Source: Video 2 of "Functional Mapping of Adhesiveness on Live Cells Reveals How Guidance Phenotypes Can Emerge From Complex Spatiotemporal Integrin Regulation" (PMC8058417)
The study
The authors use micron-size beads coated with integrin ligands to probe local adhesiveness at the front (lamellipod) and rear (uropod) of live, motile primary human effector T lymphocytes. ICAM-1 is the ligand of the integrin LFA-1; VCAM-1 is the ligand of VLA-4.

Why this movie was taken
It tests bead-cell contacts on cells not adhering to a substrate. Polarized T cells swim just above a chamber floor made non-adhesive with Pluronic F-127, without flow, and meet sedimented beads at random. Transmitted-light images, no fluorescent marker. Two clips play one after the other, labelled "ICAM beads" then "VCAM beads". No drug treatment or gene edit is mentioned for this movie. The printed clock appears to be h:min:s; it reads 00:00:00 in the first frame (ICAM) and 00:12:30 in the last (VCAM), and probably restarts between clips. The frame interval is not stated. Scale bar length is not stated for the movie; the matching figure uses 5 µm.

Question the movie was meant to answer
After a bead contacts a swimming cell, where on the cell is it over time, does it stay attached, and does this depend on the bead coating?

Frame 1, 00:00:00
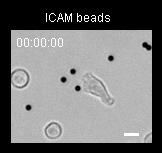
A polarized effector T cell has its front turned toward three loose ICAM-1 beads, and none is clearly bound yet. Its broad, ruffled end is the lamellipod, where branched actin normally drives protrusion; the cell body narrows behind it to a knobbed tail, the uropod, where myosin-rich cortex contracts. The nearest bead lies just ahead of the leading edge, with contact not resolved.

On Pluronic the cell should find little to grip. In other work, T cells still swim in this situation because cortical actin flows rearward, carrying linked membrane proteins that push on the fluid, while membrane is recycled to the front. A bead held by LFA-1 can therefore report two things: whether the integrin at the contact site is adhesive enough to capture ICAM-1, and whether the bound receptors are then carried toward the uropod. The later VCAM-1 clip asks the same of VLA-4. Because the cell is not attached to the floor, substrate adhesion should not bias where these integrins are active.

The nearby round, smooth-edged cells show no front or tail, so they are probably unpolarized, resting or unhealthy. Swimming itself cannot be judged from one frame, but the elongated cell's polarity predicts advance toward the bead group.

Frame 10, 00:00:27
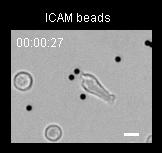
The swimming cell is remodelling its lamellipod while advancing, slowly, relative to its surroundings: it almost holds its place as several loose beads and a round cell drift, unevenly, toward its tail side. Some of that relative motion could be swimming, although uneven drift prevents a speed estimate.

The nearest ICAM-1 bead comes up against one corner of the leading edge by about 6–12 s, then slips outward and back beside the flank, where a gap now separates it from the membrane. Its sideways shift exceeds that of other free beads, so the ruffling front or the fluid it moves probably pushed it. This looks like a brush without lasting capture: too few LFA-1–ICAM-1 bonds may have formed, though a thin, unresolved tether cannot be excluded.

Meanwhile the broad front folds and, by 18–24 s, extends a narrow projection, probably actin-driven, toward the other two beads, which have drawn together. Its tip now nearly touches one, but binding is unproven. The uropod persists, so polarity is intact.

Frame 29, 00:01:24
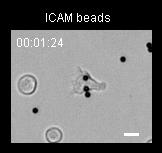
The lamellipod meets two ICAM-1 beads, and both then move rearward over the cell together. The near-touch at 27 s did not hold: a gap separates the beads from the front at 36–45 s. By 54 s they sit at opposite corners of the leading edge, and by 66 s membrane already reaches past them. At 84 s a thin, spiky lamellipod extends well ahead, while the beads lie about two bead diameters behind its edge, toward the narrowing body.

Their spacing barely changes during this transport, which favours attachment over independent drift. LFA-1 has probably engaged ICAM-1 and been carried by actin retrograde flow while new protrusion builds the front. Still, the cell could simply be sliding past beads above or below it.

The body also shortens as the uropod comes forward, probably through rear contraction. The flank bead stays beside the body and, as the captured pair moves back, now abuts one of them; it is not itself carried along the cell, so nothing yet shows that it is bound.

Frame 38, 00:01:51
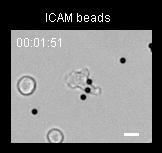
The swimming cell has moved its two ICAM-1 beads off the lamellipod and into the neck just ahead of the uropod. The membrane ahead of them lengthens while their distance to the tail tip shrinks. As the cell turns, the bead pair turns with it, and the beads draw closer together as the body tapers. Free beads barely move, so my alternative of a cell sliding past loose beads is now weaker. The beads are probably held by LFA-1 coupled to rearward cortical actin flow, while rear contraction helps by pulling the uropod forward.

The lamellipod keeps rebuilding: it rounds into a broad ruffle by 96 s, splits into finger-like folds at 102 s, then broadens again. Carrying cargo therefore does not stop actin-driven protrusion.

The third bead shows no such rearward transport. It repeatedly touches and leaves its neighbour and now sits apart, so it was probably a loose companion rather than firmly captured.

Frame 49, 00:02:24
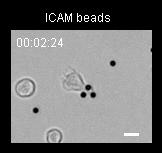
The T cell has now delivered both ICAM-1 beads to its uropod, the region where rearward cortical flow should run out. The beads close steadily on the tail tip throughout the interval, without a jump. They sit on opposite flanks around 123–132 s, then draw together as the rear tapers. By 144 s one covers the shortened tail and hides the usual knob, while the other sits at its edge.

Two processes probably add up: LFA-1-bound beads ride the actin flow backward, and contraction pulls the tail forward to meet them. Part of the approach is therefore tail shortening. The front still rebuilds, lengthening the cell around 123 s and ending with fine spikes.

The beads' presence at the rear shows transport, not yet firm retention; if LFA-1 is less adhesive at the uropod, they could soon detach. The third bead stays nearly stationary and intermittently touches its neighbour, so it ends up beside the tail largely without being carried, and its binding remains unproven.

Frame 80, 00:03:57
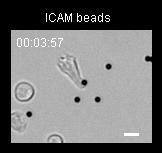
The T cell now lets go of one delivered ICAM-1 bead while its uropod keeps the other. The bead at the tail's edge loses contact almost at once: a narrow gap opens from about 150 s, and by 156–162 s the bead is clear of the tail. The third bead lies close beside the flank until about 159–165 s and then also drops behind. When the tail re-extends at 186–192 s it comes to within roughly a bead diameter of the freed bead, yet does not recapture it. The freed beads later separate from each other and stay behind, while the retained bead advances with the tail relative to the drifting free beads and round cell. That supports net swimming without a floor grip.

Reaching the uropod therefore does not guarantee retention: this bead stayed for only seconds. Fewer or lower-affinity LFA-1 bonds at the rear could explain release, while the held bead may have more bonds or contact area. Its persistence shows that the rear is not wholly non-adhesive.

The tail re-extends, exposing its knob beyond the retained bead, then the bead approaches the tip again by 237 s. Meanwhile the lamellipod keeps refolding. A second polarized cell has entered, and by 237 s its broad, probably front, end almost touches a loose ICAM-1 bead, with no binding shown.

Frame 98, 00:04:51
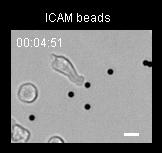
The T cell now appears to shed its second ICAM-1 bead, so the uropod's hold was temporary. The bead still overlaps the tail at 237 s, then shifts to its outer side by 255–264 s. At 273 s a small membrane bulge reaches the bead. From 276 s a narrow gap comes and goes: the membrane and bead part, meet again at about 285 s, and by 291 s the bead lies just behind a rounded uropod knob. Over these last seconds the bead slips tailward while two of the nearest free beads drift the opposite way and another barely moves, so its departure is not simply shared drift.

This gradual peeling suggests that the last LFA-1–ICAM-1 bonds broke faster than new ones formed, probably because LFA-1 is less adhesive at the rear. The bulge may be membrane held by remaining bonds, and the renewed contact at 285 s may reflect such a link, though ordinary uropod reshaping and chance touching could produce both. A thin tether cannot be excluded until the gap widens.

My earlier contrast between a released and a retained bead now looks more like a difference in release time. The lamellipod keeps remodelling and extends a narrow front projection, so polarity outlasts the cargo. The second cell, whose broad end had come up to a loose bead, turns away by about 249–255 s and leaves it behind.

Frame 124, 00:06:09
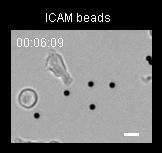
The T cell's uropod has fully released the second ICAM-1 bead. The narrow gap seen at 291 s wavers for some 25 s, closing to very near the tail around 309–315 s, then opens and reaches roughly three bead diameters by 369 s. The bead no longer follows the tail as the cell swings its rear away, so a short tether now looks unlikely. Both beads that were carried backward have therefore been shed, at different times.

The turning uropod then meets the third bead, the loose companion that lay beside the flank earlier and was never carried back. They nearly touch or briefly touch around 357 s, yet a gap is visible at 369 s. An ICAM-1 bead close to the rear is thus not captured, as expected if LFA-1 there is poorly adhesive, although the contact was short and may have been out of plane.

The lamellipod keeps splitting, extending spikes and broadening. The cell stays polarized, so shedding the beads probably reflects weak rear adhesion rather than collapse of the front–rear axis.

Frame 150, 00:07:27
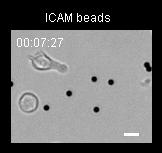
The T cell swims clear of the ICAM-1 beads, and its uropod captures none of them. After 369 s the tail knob comes back very close to the bead just behind it. Around 381 s they nearly or briefly touch, but a gap is visible again by 396 s and exceeds about three bead diameters by 447 s. This second failed encounter strengthens the idea that LFA-1 at the rear rarely forms lasting bonds, although such brief, possibly out-of-plane contacts are a weak test.

The cell reorients meanwhile. Its lamellipod broadens sideways between 408 and 435 s, then narrows to a few spikes as the uropod swings round behind the new heading, ending on a long, thin neck. Asymmetric actin protrusion probably steers the front, with rear contraction realigning the tail. Part of the widening gap is therefore this swing, but the whole body also moves forward while the nearest beads and the round cell shift little, consistent with swimming.

A bead lingers beside the round cell and then separates, so no lasting capture is evident there either.

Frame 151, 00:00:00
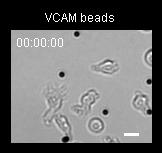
A new population of polarized effector T cells now tests VLA-4 instead of LFA-1. The clip has changed and the clock restarted, so nothing here continues the cell that shed its ICAM-1 beads. Several cells show a ruffled lamellipod and a narrower rear; the largest spreads thin, feathery folds that taper into a long tail, where the front of a second cell comes very close. One bent cell is ruffled at both ends, so its polarity is unclear.

Two cells already have VCAM-1 beads beside them: one has a bead, or two overlapping, at its tapered, probably uropod end, and another has one against its narrower side. Retention at the rear would fit adhesive VLA-4 there, but a single frame cannot distinguish binding from chance proximity, nor show whether the beads arrived by transport from the front or by direct rear capture. The test is whether they follow the tail or, like the ICAM-1 beads, fall away.

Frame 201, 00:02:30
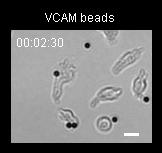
VLA-4 appears to hold VCAM-1 beads at the uropod while also capturing a new one at a lamellipod. Two overlapping beads at one cell's rear separate into a visible pair and stay there as the cell rounds, probably tilts out of plane, and re-extends its ruffled front. They advance with it while a free bead drifts the other way, so chance proximity is now unlikely. Another cell's bead also follows its tail as the front turns; at 150 s only a thin neck, or a narrow gap, lies between them.

The large feathery cell's front comes within touching distance of a bead several times from about 18 s, and lies against it by about 66–75 s, without carrying it; only from about 99–105 s does the bead move with the cell. Capture may thus need time to build VLA-4 bonds, or the earlier approaches were out of plane. The bead rides forward with the lamellipod by 126 s, then lies beside its base by 150 s, with membrane extended beyond it. Rearward actin flow probably carries bound VLA-4, although the cell's bending contributes.

A round cell repeatedly touches and loses a bead, so contact alone does not ensure capture. The bent cell resolves into one front and one tail; its ambiguity was transient.

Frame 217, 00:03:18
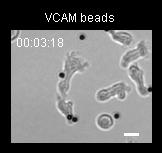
VLA-4 keeps its VCAM-1 beads at the uropod while the large feathery cell carries its newly caught bead farther back. Since 150 s that bead has gone from the lamellipod base to the neck near the tail. Membrane ahead of it lengthens as its distance to the tail tip shrinks, while a free bead drifts elsewhere. Rearward actin flow probably moves bound VLA-4, with tail shortening adding to the approach.

The paired beads stay at their cell's rear as it narrows, re-extends and advances until its front meets the feathery cell's tail. A little tail membrane now shows beyond them. The third carrier's bead is close against its tail again by 159 s and follows as the body stretches and the front swings. This favours a thin neck over the gap I allowed at 150 s, and retention under reshaping suggests VLA-4 is adhesive at the rear, though ICAM-1 beads also lingered before release.

The round cell's bead separates again, so it was not firmly captured.

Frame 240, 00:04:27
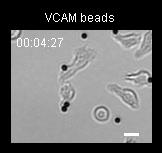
VLA-4 continues to hold VCAM-1 beads at the rear through repeated reshaping, already longer than either ICAM-1 bead lasted after reaching the uropod. The pair stays on its cell's tail as the body rounds and advances. The two beads swivel, spread along the tail by 4:15, then close up again, so their attachments are probably flexible membrane rather than rigid. The third carrier rounds, then throws out two thin front projections, with its bead still on the opposite side, partly out of view. A bead re-enters view at the tapered end of another cell, probably a further rear-held bead.

The feathery cell's bead moves slightly closer to the tail by 3:30, then nearly stalls short of the tip while the front keeps remodelling. By 4:27 a thin strand seems to link it to the flank, perhaps membrane pulled out by surviving bonds. Rearward flow may weaken there, or drag may hold the bead back.

The round cell's bead drifts well clear, confirming non-capture.

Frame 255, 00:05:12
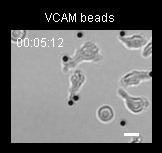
VLA-4 keeps VCAM-1 beads at the rear while the cells contract and re-extend ahead of them, so retention survives strong reshaping. The third carrier shows this best: it rounds into a compact, spiky body by 4:48, with a thin neck reaching back to its bead, then stretches out again by 5:12 with the bead still at the tail end. The further carrier also shortens around 4:57 and re-elongates without losing its bead, which strengthens my tentative reading that it is held at the rear.

The paired beads swivel at the tail tip but stay with it as their cell stays compact until about 4:48, throws a fold forward at 4:57 and lengthens. They advance differently from the free bead and round cell, consistent with being towed.

The feathery cell's bead closes slightly on the tail tip after about 4:57, so its stall was incomplete. Its attachment now lies near a narrowed, forked-looking rear, probably through residual rearward flow plus tail shortening.

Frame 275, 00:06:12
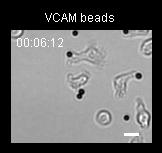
VLA-4 keeps every rear-held VCAM-1 bead still in view attached, and the feathery cell now brings its front-captured bead level with the tail end. The forked rear becomes clearer: one membrane prong runs to the bead while the bare tail tip forms the other, so the bead is probably carried by membrane pulled out at its adhesion site. It has stayed bound for about 4.5 minutes since first contact, against roughly 4 minutes for the longer-held ICAM-1 bead. That is a fairer comparison than beads of unknown arrival time, though only modestly longer so far.

The front fans out until about 5:51, then narrows, so protrusion continues without freeing the bead.

The paired beads' carrier spreads its front sideways by 5:51, then shortens and bends, probably by rear contraction, bringing the body down to the beads. Another carrier swings its front nearly a right angle while a thin tail still reaches its bead. A bead-free cell also turns, so steering does not require cargo.

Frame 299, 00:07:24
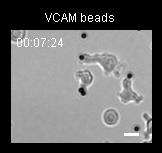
VLA-4 now holds the feathery cell's front-captured VCAM-1 bead at the very end of its uropod. The bare tail prong still reaches beside or slightly behind the bead until about 7:00. By 7:12–7:24 the fork has closed into one stalk with the bead at its tip. Rear contraction probably drew the bare prong in and merged it with the bead's membrane, although rotation could superimpose the two. This bead has stayed bound for nearly six minutes since first contact, now clearly beyond the ICAM-1 beads' roughly four, which strengthens the case for adhesive VLA-4 at the rear.

Reshaping still does not dislodge cargo. The sharply bent carrier straightens by 6:36, rounds up by 6:48 with a thin tail holding its bead, then shortens and spreads two front lobes. The paired beads' carrier rounds, exposing a neck to its beads, and redirects its front while the beads swivel but stay. The feathery front refolds and finally sends out a thin, partly out-of-focus process. The further carrier leaves view, so its bead's fate is unknown.

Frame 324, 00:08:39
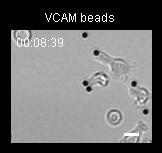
VLA-4 still holds the feathery cell's front-captured VCAM-1 bead at the uropod tip, about seven minutes after first contact. The bead follows the advancing tail past a free bead that shows no such sustained advance, so the bond withstands towing. The front refolds into a fan with fine, hair-like spikes while the single rear stalk persists, which favours a true merger of the fork over chance superposition.

The paired beads' carrier tests retention during repolarization. It extends two opposed projections by 7:48, then keeps one curved front by 8:00, probably as one actin-rich front outcompetes the other. Its beads separate by 8:15–8:27 but remain at the narrowed tail and move with it, so they probably have separate attachments.

The third carrier bends, leaving a small knob beside its bead at 7:48, then elongates and rounds. Its bead follows despite a possible narrow gap from 8:27, so a thin tether is plausible. Another cell overlaps a bead at 8:00 but separates by 8:15: VCAM-1 contact does not guarantee capture.

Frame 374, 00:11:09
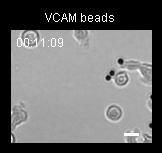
VLA-4 keeps the VCAM-1 beads at the rear while both central cells tow theirs forward. The feathery cell's bead has now stayed bound for about 9.5 minutes since capture. It and the paired beads advance by roughly one and a half scale bars while the nearby round cell barely shifts, so drift alone is an unlikely explanation. The feathery front leaves view, and by 10:45 a little tail membrane shows beside the bead, suggesting attachment at the side of the tip.

The paired beads' carrier rounds by 9:03–9:30, then elongates by 9:54, with a separate membrane edge running toward each bead. This favours separate attachments. It shortens again and looks round by 11:09, probably through cortical contraction, end-on tilting or both, yet the beads turn with its rear and stay beside it.

The third carrier's suspected gap is filled by a neck at 9:03 and a narrow tail at 9:30, supporting the tether. Its bead stays beside it until at least 10:45, even as the part of the body in view rounds. Its front also comes up to a free VCAM-1 bead at about 8:48, and around 10:00 a bead lies beside the same side of the cell, but no rearward transport is seen, so capture there is unresolved. The cell then passes almost wholly out of view.

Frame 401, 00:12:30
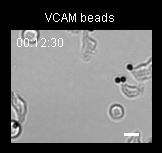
VLA-4 keeps the VCAM-1 beads at the rear to the end of the clip. The feathery cell's bead has stayed bound for nearly 11 minutes since front capture. It remains at one corner of the uropod as the visible body swings to a new heading and the thin rear gives way to a broader one, probably as contraction draws the body back toward the bead.

The paired beads' carrier, round at 11:09, puts out a process by 11:36 and is elongated and ruffled by 12:03. It later bends into a crescent. Its beads overlap, then lie side by side, but stay at the rear, apparently through a thin link by 12:30. Polarity and the adhesive site thus outlast rounding.

A bead overlaps a round cell beside another cell's tail, so its attachment is unclear.

Both ICAM-1 beads carried back were released within about two and a half minutes of reaching the uropod. This contrast fits LFA-1 being weakly adhesive there and VLA-4 strongly so, though few cells and unknown bead ligand densities limit the comparison.

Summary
Swimming effector T cells keep an actin-rich lamellipod in front of a contractile uropod without gripping the floor. Beads report whether surface integrins bind and where bound sites go; rearward cortical flow and tail shortening probably move them together.

In the ICAM-1 clip, one cell's lamellipod engages two beads at about 0:54 and carries them to the uropod by 2:24. One loses contact within about 15 s and is clear by about 2:36–2:42; the tail comes close to it again at 3:06–3:12 without recapture. The other follows the tail past 3:57, touches it intermittently at 4:36–4:48 and is well clear by 6:09. Near or brief rear contacts with a third, never-transported bead at about 5:57 and 6:21 produce no lasting capture. A second cell comes up to a loose bead at about 3:57 and leaves it.

In the VCAM-1 clip, a feathery cell's front approaches a bead several times, catches it at about 1:39 and moves it to the neck by 3:18. The bead slows, becomes level with the tail by 6:12 and occupies its tip by about 7:12. It remains attached at 12:30. A pair present at another cell's rear from the start also stays through rounding, turning and advance, and a third cell's bead follows its tail until the cell leaves view.

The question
The movie answers this partly. Beads captured at the front move to the uropod with both coatings. Retention then differs: the two ICAM-1 beads leave within about 15 s and two and a half minutes of arrival, whereas the feathery cell's VCAM-1 bead stays at the rear from 6:12 to 12:30, and a pair stays for the whole clip.

This fits weak LFA-1 and strong VLA-4 adhesiveness at the uropod. Work on crawling T cells points the same way: active LFA-1 is reported toward the front and active VLA-4 toward the rear (reviewed in PMC10651737). However, the front-to-rear path is seen in only one cell per coating, most other VCAM-1 beads start at the rear, some carriers leave view, and ligand densities are unknown. Not every front approach led to capture with either coating, and direct rear capture was barely tested.

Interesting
1. The VCAM-1 bead slows near the uropod, where the rear is visibly forked between about 4:50 and 7:05. Weakening cortical flow, or VLA-4 pulling membrane away from the cortex, could explain this. I am moderately sure of the fork, less of its cause. Imaging membrane and F-actin, with mild myosin II inhibition, would separate these.

2. The paired beads' site becomes the rear again after rounding and competing projections (7:48–8:00, 11:09–12:30). The cell may remember its rear, or the bound beads may help define it. I am moderately sure of the persistence, unsure of causation. Comparing repolarization with and without beads, using a uropod marker, would test it.

3. One cell sheds its two ICAM-1 beads about two minutes apart, the first almost on arrival, the second after a small membrane bulge (4:33) and brief renewed contact (4:45). Release may depend on local bond number rather than a cell-wide LFA-1 switch. Confidence is low with two beads; varying ICAM-1 density and imaging active LFA-1 would help.

